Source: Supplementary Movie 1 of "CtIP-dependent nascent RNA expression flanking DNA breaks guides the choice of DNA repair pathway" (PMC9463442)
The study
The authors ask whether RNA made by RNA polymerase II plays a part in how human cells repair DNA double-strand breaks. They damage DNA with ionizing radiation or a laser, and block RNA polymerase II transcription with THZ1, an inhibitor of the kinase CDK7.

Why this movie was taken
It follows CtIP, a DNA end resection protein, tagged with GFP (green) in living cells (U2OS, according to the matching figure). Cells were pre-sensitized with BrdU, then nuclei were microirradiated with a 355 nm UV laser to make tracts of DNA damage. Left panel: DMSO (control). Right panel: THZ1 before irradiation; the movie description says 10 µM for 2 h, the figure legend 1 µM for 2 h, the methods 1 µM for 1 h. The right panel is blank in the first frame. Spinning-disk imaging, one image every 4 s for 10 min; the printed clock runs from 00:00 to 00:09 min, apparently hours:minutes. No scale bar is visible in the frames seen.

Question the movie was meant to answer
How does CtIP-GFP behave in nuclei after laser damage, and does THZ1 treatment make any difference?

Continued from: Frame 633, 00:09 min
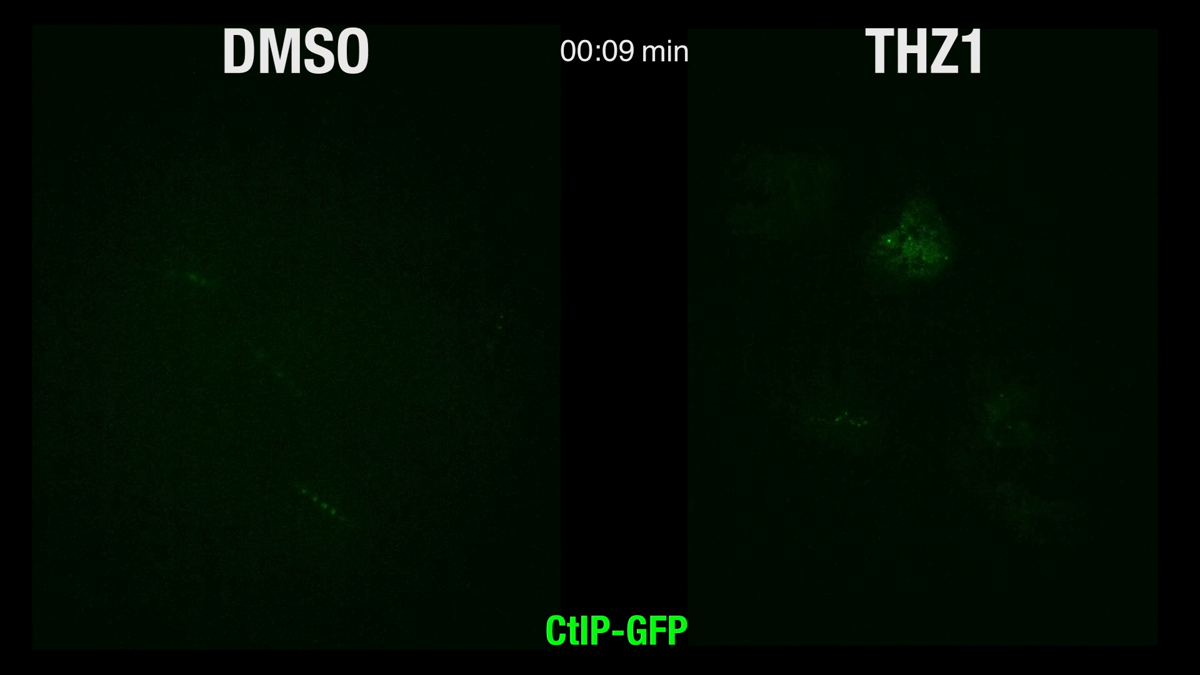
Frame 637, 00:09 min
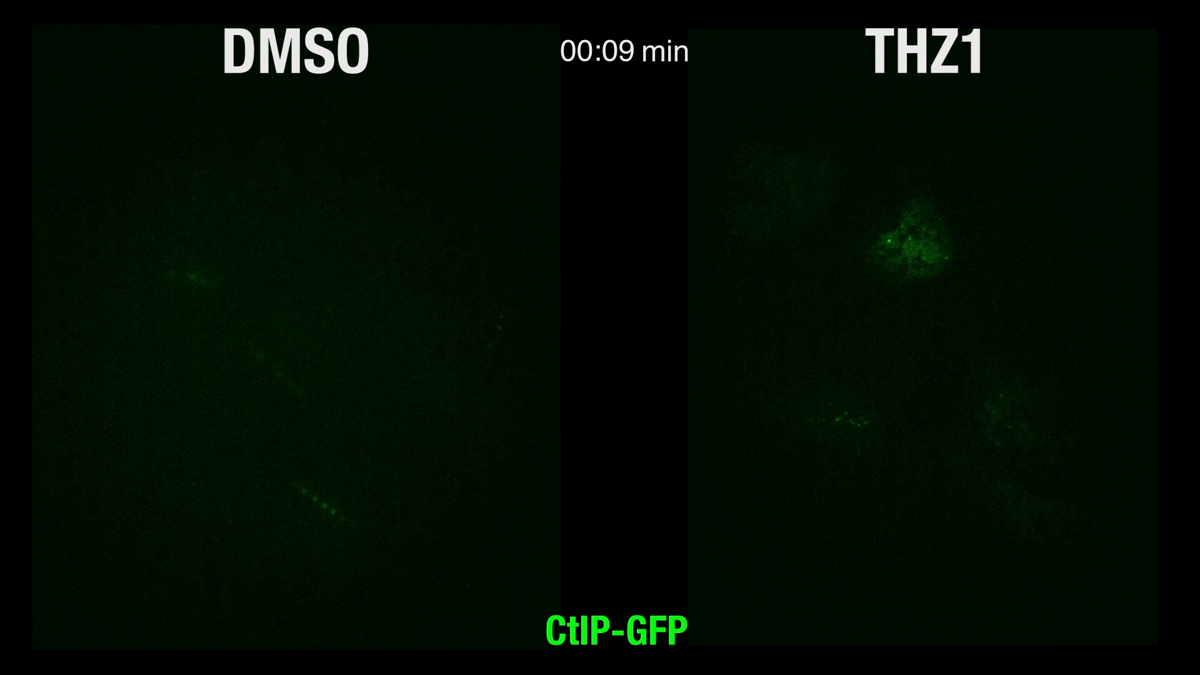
CtIP shows no change here because both panels still hold the last exposure, so the slight differences carry no biology. That exposure fixes the end state. The lowest control track keeps its central beads, the other two are near background, and the lobed THZ1-treated nucleus keeps its diffuse pool and strongest focus. CtIP is thus still held on damaged chromatin as the movie ends, so neither condition shows complete release.

In the treated neighbour, CtIP sits in a short, uneven zigzag of foci, unlike the evenly spaced control beads. It may be binding only some breaks along the laser path, or following local chromatin, but a weak signal could look just as irregular. The movie therefore ends with CtIP recruited under THZ1, though more weakly early on. It cannot show whether lost transcription, altered CDK activity or unequal damage is responsible.

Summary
CtIP moves from a diffuse nuclear pool onto damaged chromatin, where it normally helps MRN start end resection. At 00:00 it was diffuse, with a few stable puncta. About 45 s in, all three clear control nuclei began to build a row of CtIP beads. The tracks reached half their peak at about 1.5 min and plateaued at about 2.7–3.5 min, while roughly a quarter to two-fifths of the diffuse signal was lost. One control nucleus also gained many small puncta beside its track. The control tracks then lost over four-fifths of their contrast by 00:09, with beads in place. The diffuse pool fell with them, so release into the nucleoplasm cannot be the whole cause.

Under THZ1, a band in the lobed nucleus and a faint line in a dim neighbour began at about the same clock time. They reached half their peak slightly later, at about 1.7–2.0 min, and levelled off between about 3.5 and 5 min. By 00:09 they still kept about three-fifths of their peak. A third nucleus, without foci at the start, gained scattered foci from about 00:01–00:02, first as a short, crooked cluster.

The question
The movie answers this partly. CtIP-GFP gathers at laser damage within a minute in controls, and THZ1-treated cells also recruit it, but less and somewhat more slowly. Onset is similar on the clock, so the lower level does not look like a simple delay, although the laser time in each panel is not marked. Averaged across its broad width, the lobed nucleus's stripe peaks at about 60–80% of the control tracks. Relative to each nucleus's starting diffuse signal, both treated tracks reach only about a quarter to a half of the control level. The 00:01 frames show the contrast best. Later the gap closes because controls fade, not because treated cells catch up. Few cells, uneven expression and focus, and no damage marker limit the conclusion. THZ1 also inhibits CDK12 and CDK13 [PMC6251623], besides its possible effect on cell-cycle CDKs, so the movie cannot assign the difference to lost RNA synthesis, and it does not measure resection.

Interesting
First, control nuclei lose about two-thirds or more of their total CtIP signal after the peak, while the lobed treated nucleus loses about a seventh. Equal bleaching does not explain this, and the lowest control track's beads do not broaden as simple defocus would predict. In other work, CtIP lacking a cluster of CDK sites reaches laser damage normally but leaves more slowly [PMC3585124], so reduced CDK activity could favour retention under THZ1. Confidence is low, because stronger bleaching or focus drift in one panel remains possible. Z-stacks, matched unirradiated cells and a CDK-site mutant would test it.

Second, new small CtIP foci appear off the main tracks in both conditions during minutes 1–3, most clearly around the uppermost control track and in the lobed and third treated nuclei. They may mark weaker damage from scattered laser light, or CtIP spreading to other breaks. Their appearance is fairly certain, their cause is not. Co-imaging with γH2AX and comparison with unirradiated nuclei would help.

Third, the lobed THZ1 nucleus looks about a fifth narrower by 00:09, and its stripe blends into a granular CtIP network. This could be chromatin rearrangement, or rotation and focus change. The shape change is clear, its cause uncertain. Z-stacks with a DNA marker, including unirradiated THZ1 cells, would test it.

